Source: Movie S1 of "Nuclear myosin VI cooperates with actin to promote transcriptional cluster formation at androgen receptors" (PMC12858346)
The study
The authors ask whether myosin VI, a motor protein that walks along actin filaments, takes part in androgen receptor (AR) signalling in the nucleus. They use protein pull-downs, super-resolution imaging, inhibitors and reporter assays, mostly in prostate cancer cells.

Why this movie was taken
To watch AR and myosin VI together in a living cell. A mouse NIH3T3 fibroblast co-expresses AR-GFP (shown red) and Halo-tagged myosin VI (shown cyan, JFX650 ligand). It was hormone-deprived, then given 10 nM dihydrotestosterone (DHT, an AR ligand); imaging began 16 h later. Live structured illumination microscopy in burst mode, about 18 frames per second. The first frame is an overview (scale bar 5 µm, clock 0.000 s); the last is a close-up (scale bar 0.2 µm, clock 18.510 s). When the view changes, and whether the clock restarts then, is not known. No untreated cell is visible in these two frames.

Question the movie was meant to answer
How are the AR and myosin VI signals positioned relative to each other in a living, DHT-treated cell, and does this change over time?

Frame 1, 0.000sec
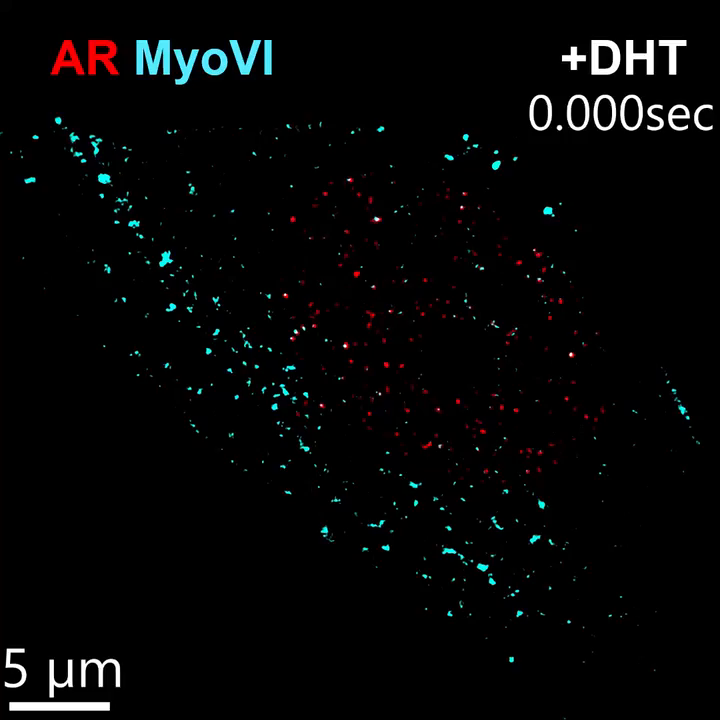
Androgen receptor (AR) is a hormone-activated transcription factor. Without ligand it is held largely in the cytoplasm by chaperones; from other work, DHT binding releases it into the nucleus, where it binds DNA briefly and gathers with coactivators in small foci. Myosin VI walks toward actin minus ends and is best known for endocytosis and vesicle transport, but a nuclear pool has been linked to RNA polymerase II clustering (PMC8924246), and the motor binds some nuclear receptors (PMC5707354). The movie asks whether that pool sits with AR, and whether any pairing lasts.

After 16 h in DHT, this fibroblast has AR in its nuclear, ligand-bound distribution: roughly 150 resolvable AR foci fill a rounded territory about 15 µm across, taken as the nucleus because no DNA marker is shown. AR-poor gaps inside it are probably nucleoli. Most myosin VI lies outside, as larger clusters in the cytoplasm and along the cell edges, probably on endocytic vesicles and cortical actin. Smaller, dimmer myosin VI puncta occur within the AR territory. About a fifth of the clearer AR foci coincide with or touch one, roughly three times the share expected when the motor pattern is displaced by about a micrometre, so chance crowding alone is unlikely. Most AR foci have no detectable partner, though reconstruction may hide diffuse motor. Overlap still does not show binding, and without an untreated cell the pairing cannot be credited to DHT.

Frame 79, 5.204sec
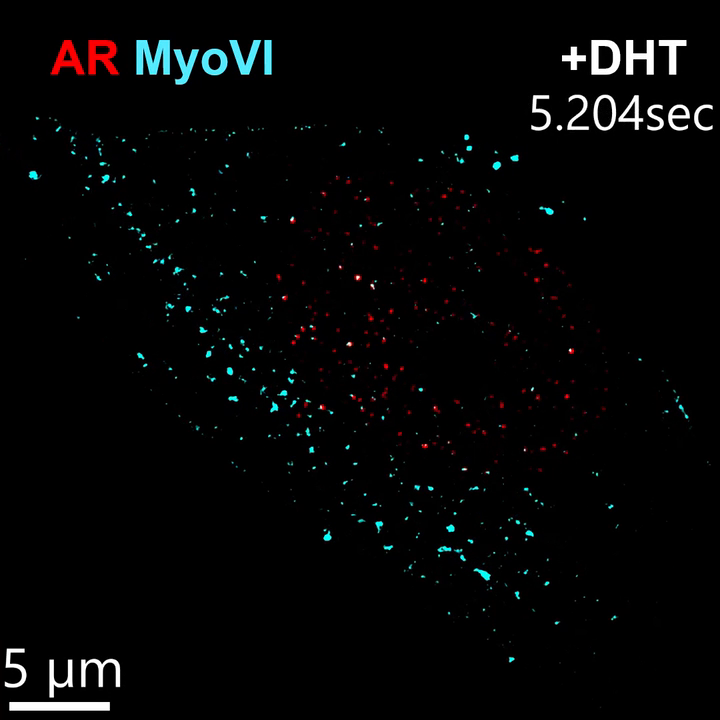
AR foci act as fairly stable sites over these 5 s, while myosin VI at them comes and goes. Many of the brighter AR foci stay within a few tenths of a micrometre of where they were, and the AR-poor gap persists, as expected if AR gathers on slow-moving chromatin. In other work single AR molecules bind only for seconds, so a focus probably outlasts its individual receptors.

Myosin VI pairing varies by site. Two or three foci, including one beside the right nuclear margin, keep or repeatedly regain overlap. A bright focus left of centre starts almost bare and later gains myosin VI, which argues against simple bleed-through, while one above it loses most of its overlap. Repeated overlap at the same foci favours tethering over chance, but focus drift and reconstruction noise could mimic exchange.

In the cytoplasm, some large myosin VI clusters stay put while others shift or break up, consistent with a mix of anchored and moving vesicles.

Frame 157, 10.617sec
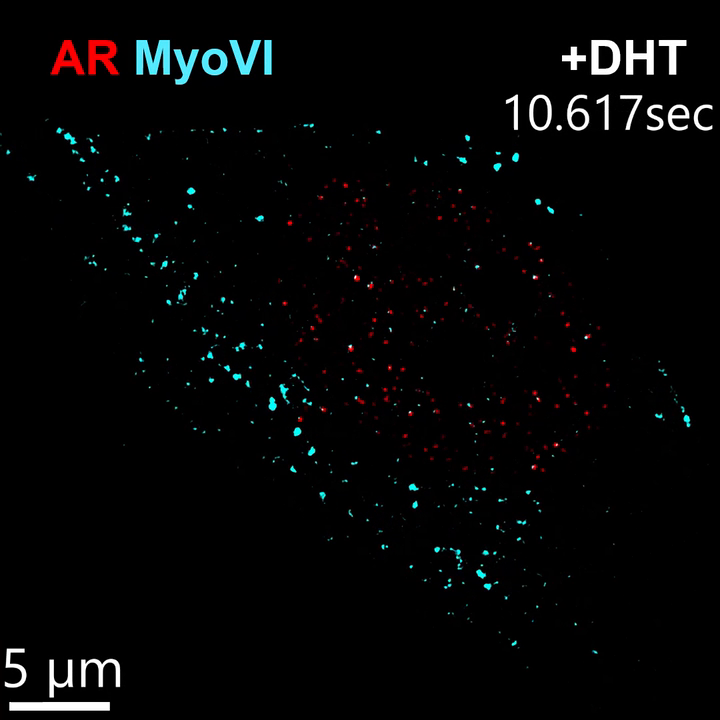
Myosin VI keeps joining and leaving AR foci that themselves largely stay put, so pairing looks like a site-by-site, seconds-scale state. The bright AR focus left of centre, which gained myosin VI earlier, shows overlap through most of this interval, with a gap around 8 s, and has it at the end. A focus near the upper right nuclear margin starts bare, gains myosin VI by about 6.5 s and still has it at 10.6 s. The right-margin focus loses overlap by about 6.9 s, regains it from about 7.7 to 9.4 s and loses it again, while its AR signal remains: AR clustering there does not require continuous, detectable myosin VI. Molecules probably exchange at a persistent chromatin-associated site, although slight axial movement could also make the signal blink. Most foci remain unpaired, with no clear overall trend.

Above the nucleus, large myosin VI clusters barely move, but a small one separates from its neighbour by about 6 s and then stays roughly 0.8 µm away, perhaps a vesicle released and re-tethered to actin.

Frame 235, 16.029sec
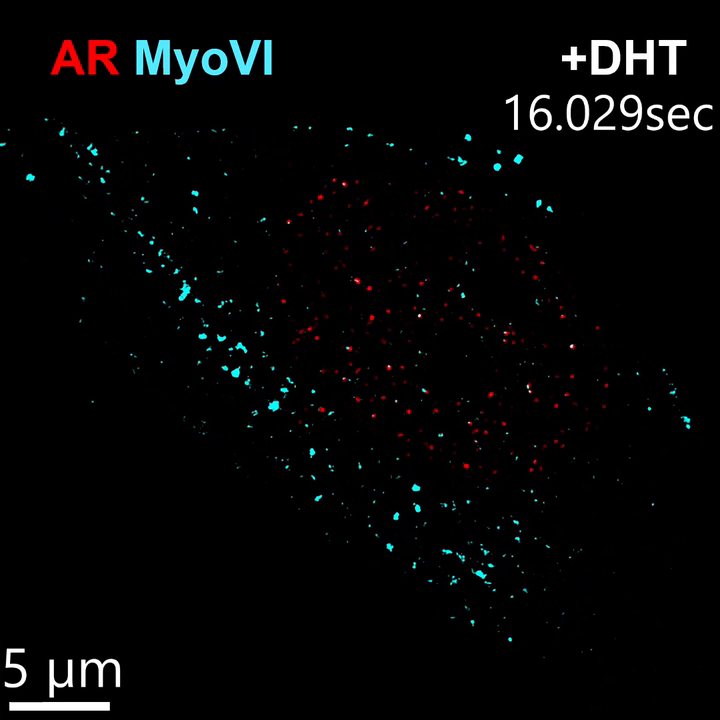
Myosin VI keeps redistributing among AR foci, with neighbouring sites changing in opposite directions. The right-margin focus is bare until about 12 s, when a faint motor signal appears at its edge; clear overlap is back by about 13.1 s and holds to 16.0 s, its third visible pairing. Two foci left of centre weaken meanwhile. The upper one keeps strong overlap to about 13.5 s, has only traces around 14.6 s, then carries a narrow band of myosin VI inside it again by 15.6 s. The lower is bare by 13.3 s and ends as weak AR beside a myosin VI punctum. The upper-right focus has overlap from about 12.3 to 14.8 s, but little at 16.0 s.

These opposite changes argue against whole-nucleus focus drift, although local axial movement and reconstruction noise remain possible. Recurrence at one persistent AR site fits repeated short-lived binding, perhaps through shared coactivators or the transcription machinery, but overlap cannot show direct contact or motor activity. Pairing still involves a minority, about a fifth to a quarter of the clear foci, with no net increase.

In the cytoplasm, the large clusters above the nucleus remain almost fixed, so the split pair stays apart, while a bright cluster beside the nucleus on its lower-left side disappears, by dispersal or by leaving focus.

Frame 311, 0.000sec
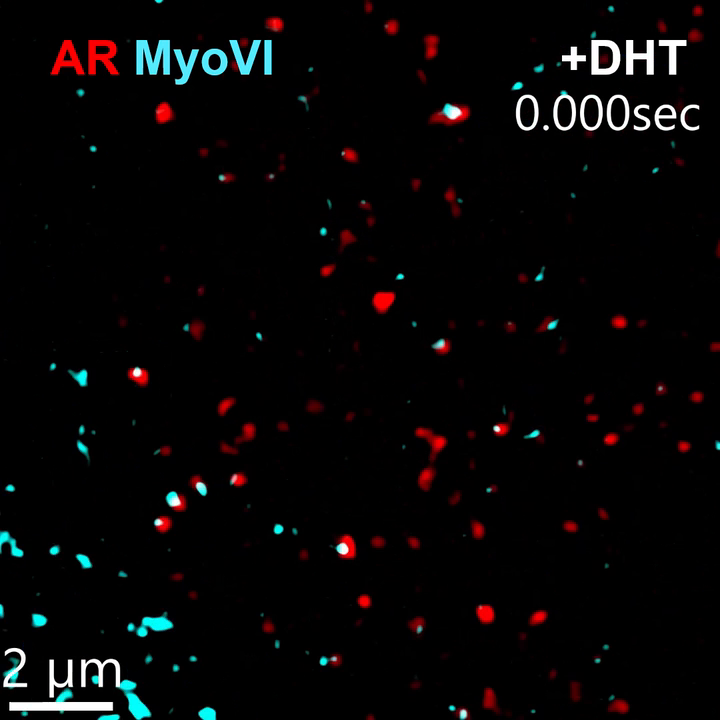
Myosin VI occupies parts of AR foci rather than blending evenly with them. The clock returns to zero and the same cell is enlarged: this is the opening instant replayed, so its differences from 16.0 s are not new behaviour. Before the reset, pairing stayed limited to a minority of foci until the run ended at about 18.5 s.

Near the lower-left nuclear margin, four neighbouring AR foci within about 1.5 µm each carry or touch a myosin VI punctum. At several paired sites, the motor forms a compact spot about 0.05–0.1 µm off the AR centre, as if bound to one part of a larger assembly, perhaps coactivator or polymerase-rich chromatin. Most offsets point the same way, with a median near 0.05 µm, so channel misregistration may contribute, although a few point the opposite way. Some of the largest AR foci have no detectable myosin VI, so AR accumulation alone does not predict pairing. Even this close, adjacency does not show direct binding.

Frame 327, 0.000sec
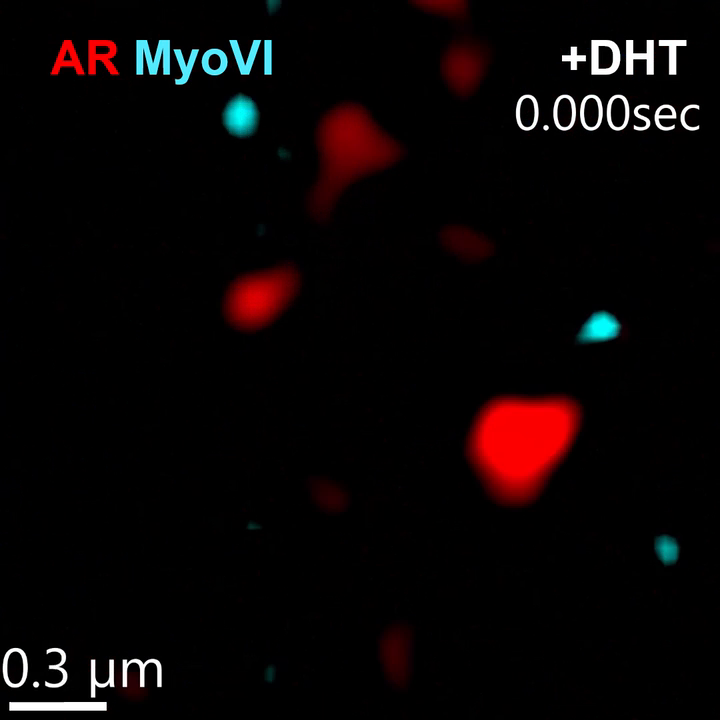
No time has passed: the view has only closed in on the same opening instant, so neither protein has moved. It gives a baseline in which AR and myosin VI are near each other but separate. The largest AR focus here is about 0.35 µm across, wider than the resolution limit, and has uneven lobes, as if several receptor clusters on neighbouring chromatin had merged. It carries no detectable myosin VI, yet one compact motor punctum sits about 0.4 µm from its centre, leaving a gap of nearly 0.2 µm, and a dimmer one lies slightly farther off. A third punctum sits beside a weaker, irregular AR focus, also without overlap.

These gaps exceed the roughly 0.1 µm offset that channel misregistration might explain, so the proteins probably occupy separate nearby complexes here, although dim motor could go undetected. If the clock runs on, approach and lingering would favour capture; continued separation would favour mere crowding.

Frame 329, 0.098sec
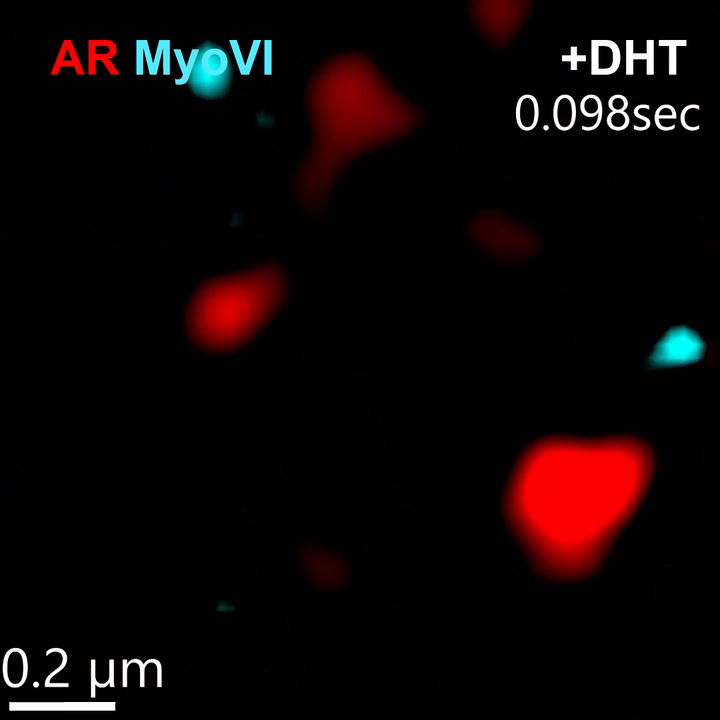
AR and myosin VI show neither capture nor separation here, but this step tests little. The clock has advanced 0.1 s, yet after allowing for the tighter view the large AR focus, the nearest myosin VI punctum, the motor beside the upper AR focus and even the faintest motor specks are unchanged. This is most likely the opening image enlarged again, so it gives no independent evidence that either protein is held still. The dimmer motor punctum has only been cropped out, not released.

The baseline therefore stands: a large, bare AR focus about 0.35 µm across, with compact myosin VI a few tenths of a micrometre from its centre. From other work, single steroid receptors stay bound to chromatin for seconds at most sites (PMC5482060), and a freely diffusing protein would probably cross this field within 0.1 s, so only the following seconds can separate tethering from crowding.

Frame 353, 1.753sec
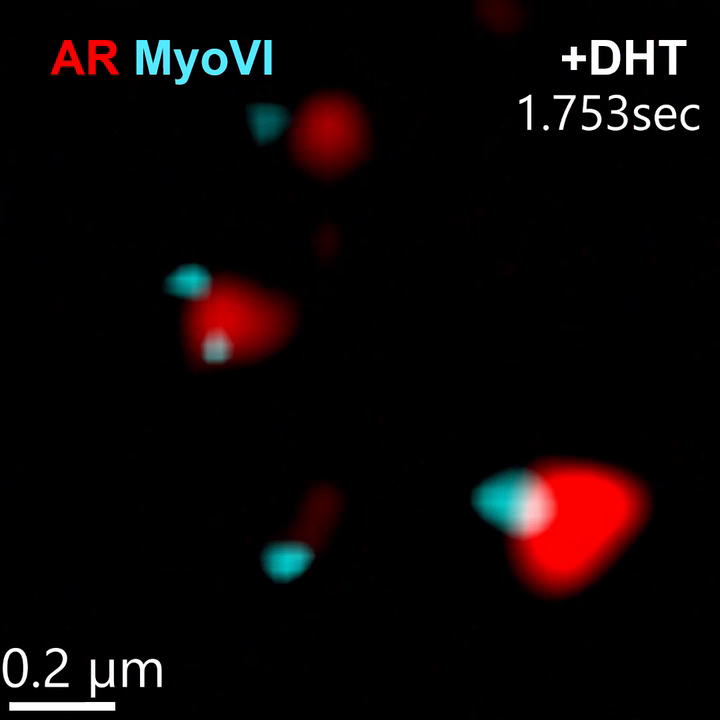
Myosin VI now joins the large AR focus, but not by capture of its earlier neighbour. That punctum dims by 0.5 s without approaching and is gone by 1.1 s, while separate motor signal appears at the opposite edge of the focus by 0.7 s, overlaps it by 1.1 s and strengthens through 1.75 s. Local assembly, or arrival from above or below, fits better than sideways travel along actin.

Neighbouring AR sites gain myosin VI too: the middle focus acquires one spot by 1.1 s and a second by 1.3 s, both persisting, while puncta settle beside the upper and a weak lower focus. Persistence for 0.4–1 s favours brief retention at AR-rich chromatin over passing diffusion. The large focus meanwhile loses a lobe and the upper one its tail, perhaps as receptors exchange or chromatin shifts.

The near-simultaneous gains could partly reflect a small focus change, and because the motor lies mostly on the same side of each AR focus, channel misregistration could affect the apparent overlap.

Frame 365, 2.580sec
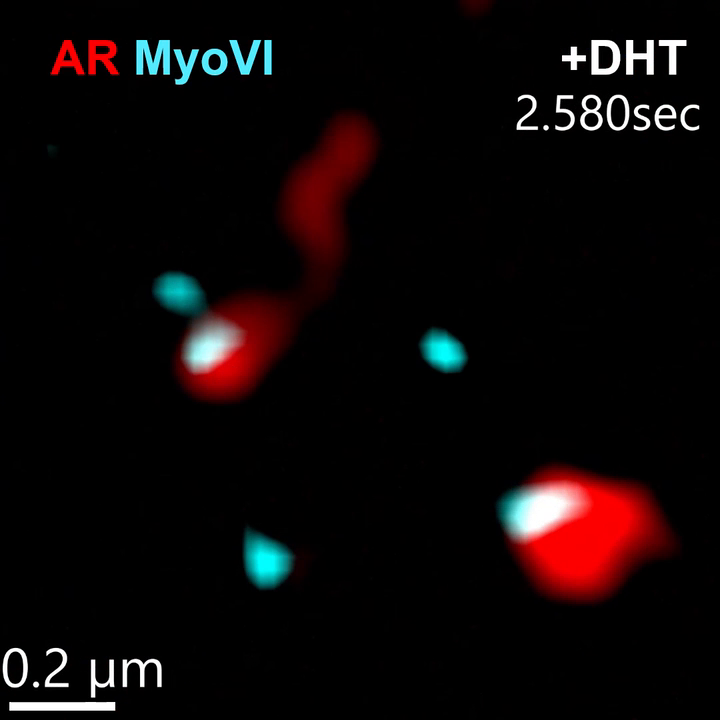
Myosin VI becomes more deeply associated with two AR foci while pairing weakens elsewhere. At the large focus, the motor spot shifts about 0.05 µm inward by 2.17 s and lies almost wholly within the AR signal; by 2.58 s it stretches along the edge but still overlaps. At the middle focus, the inner spot strengthens by 2.17 s and persists while the outer one stays beside it. Motor leaves the upper focus by 2.37 s, and at the weak lower site it nearly vanishes, then returns as AR fades. These differing shifts cannot all come from a fixed channel offset or a uniform focus change, though local axial motion remains possible.

AR itself reorganises: the upper focus extends and joins the middle one by 2.37 s. The bridge carries no detectable motor, so it probably reflects receptors along intervening chromatin, or chromatin entering focus, rather than myosin VI-driven joining. A bright motor punctum also appears at 2.58 s away from AR, showing that motor clustering does not require detectable receptor.

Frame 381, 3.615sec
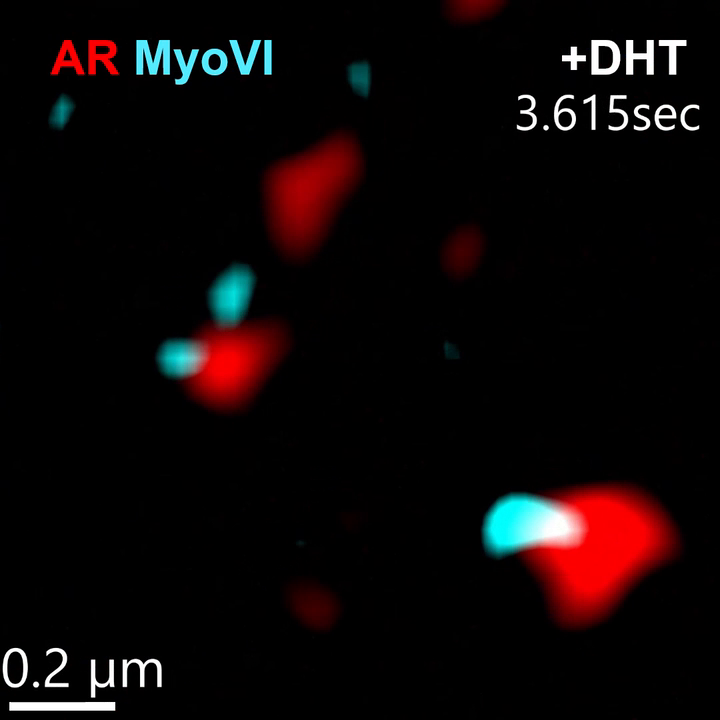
Myosin VI moves from within the AR foci toward their edges while keeping contact. At the large focus, the motor signal grows from 2.99 s and elongates outward, and by 3.6 s only its inner end overlaps AR, partly because AR withdraws from that margin. At the middle focus, the inner spot enlarges as its outer neighbour vanishes by 2.79 s, then weakens. By 3.4 s two edge spots replace it, and the upper one brightens just outside AR. Changing attachment sites or local exchange could explain this; steady motor transport is not shown.

Away from strong AR foci, motor is lost: the isolated punctum fades almost in place and the lower pair disappears by 3.4 s. The large focus has held motor since about 1.1 s, which hints at longer retention at AR-rich sites, though the sample is tiny and focus changes could contribute.

The AR bridge breaks by 3.2 s, so the join was transient. Two faint AR foci appear without motor, so detectable AR clustering need not begin with myosin VI.

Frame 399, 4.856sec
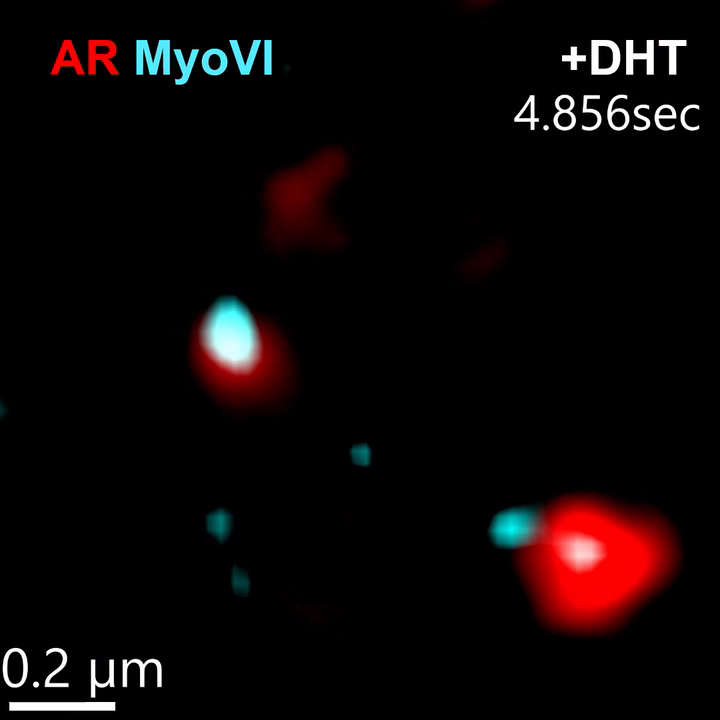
Myosin VI now concentrates inside the middle AR focus, reversing the earlier drift to the edges. Its two edge spots join by 4.03 s into a strand about 0.4 µm long that reaches toward the upper AR focus without overlapping it. The side branch is gone by 4.44 s. The far end then retreats about 0.2 µm in 0.4 s while signal builds within AR, ending as one compact spot. Motors gathering along a short actin filament could do this, but so could loss at the far end with binding at AR. The retreat, about 0.5 µm/s, is roughly four times the 0.13 µm/s of paired myosin VI motors on actin in vitro (PMC4377546), and no actin is labelled.

Meanwhile the large AR focus loses most of its motor after 4.44 s, leaving a small edge punctum and, by 4.86 s, a separate inner spot. These opposite changes argue against a uniform focus shift. AR dims at the middle and upper foci but stays strong at the large one, so local motor and receptor levels need not rise together.

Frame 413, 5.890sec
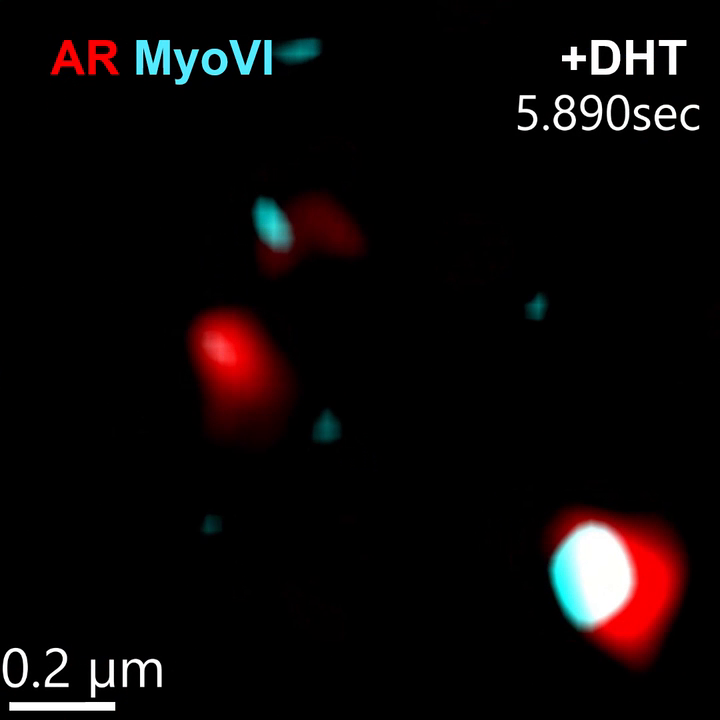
Myosin VI builds up again at the large AR focus, which had almost lost it. The outer punctum is gone by 5.06 s while the small inner spot stays unchanged. By 5.27 s the motor fills a broad patch inside the receptor signal, and it stays to 5.9 s, by then about 0.2 by 0.25 µm. This pause argues against the edge punctum simply moving inward. Recruitment from diffuse, undetected motor, or a cluster arriving along the imaging axis, fits better. The motor then reaches the near edge partly because AR withdraws there, so the exposed margin is not clear motor export.

The middle focus does the reverse: its AR brightens by about 5.1 s and lengthens, and its motor then dwindles, mostly between 5.5 and 5.7 s, to almost nothing. The upper focus gains a motor punctum from 5.48 s, with no strand linking it to the middle one. Repeated re-pairing at a lasting AR site favours reversible binding over chance, but these traces do not show whether either protein recruits the other, and axial motion remains possible.

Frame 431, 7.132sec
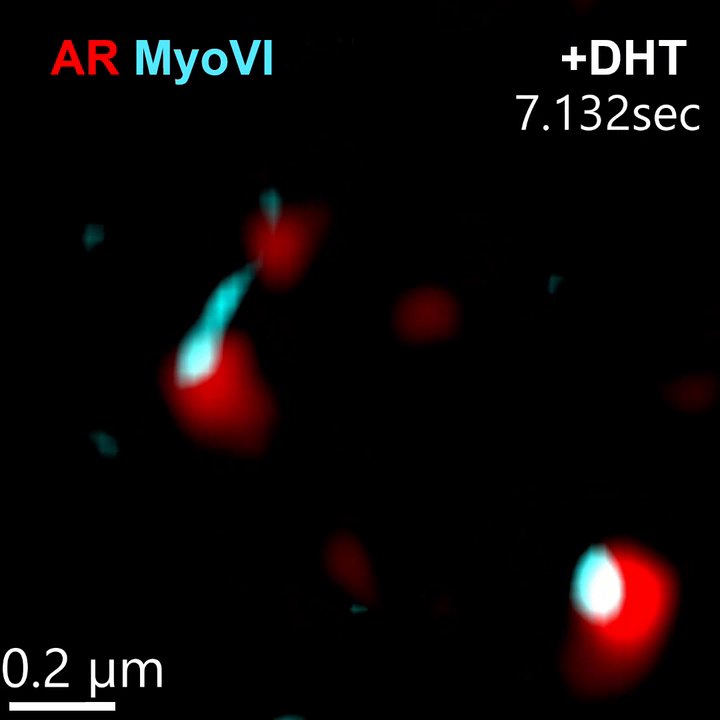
Myosin VI returns to the middle AR focus along a strand that now spans the gap to the upper one. The middle focus is essentially bare from 6.1 to 6.7 s while its AR persists. A faint motor streak then appears between the foci at 6.9 s, and within 0.2 s it brightens and extends into the middle focus, where its end is brightest. A similar strand occupied this gap about 3 s ago, so a lasting scaffold, perhaps a short actin filament or chromatin fibre, may guide binding. The extension, about 0.2 µm in 0.2 s, is several times faster than myosin VI moves along actin in vitro (PMC4377546), which favours recruitment along the scaffold.

At the large focus, the motor shifts outward by 6.5 s and then loses its outer part by 6.9 s, leaving a smaller spot still overlapping AR. AR here contracts while motor is present, its total signal falling by about a quarter from 5.9 s, so neither protein simply follows the other up. The upper focus loses most of its motor by 6.7 s, before the strand appears, so direct transfer is not shown. Several faint AR foci appear without motor, again suggesting independent AR clustering, or chromatin entering focus.

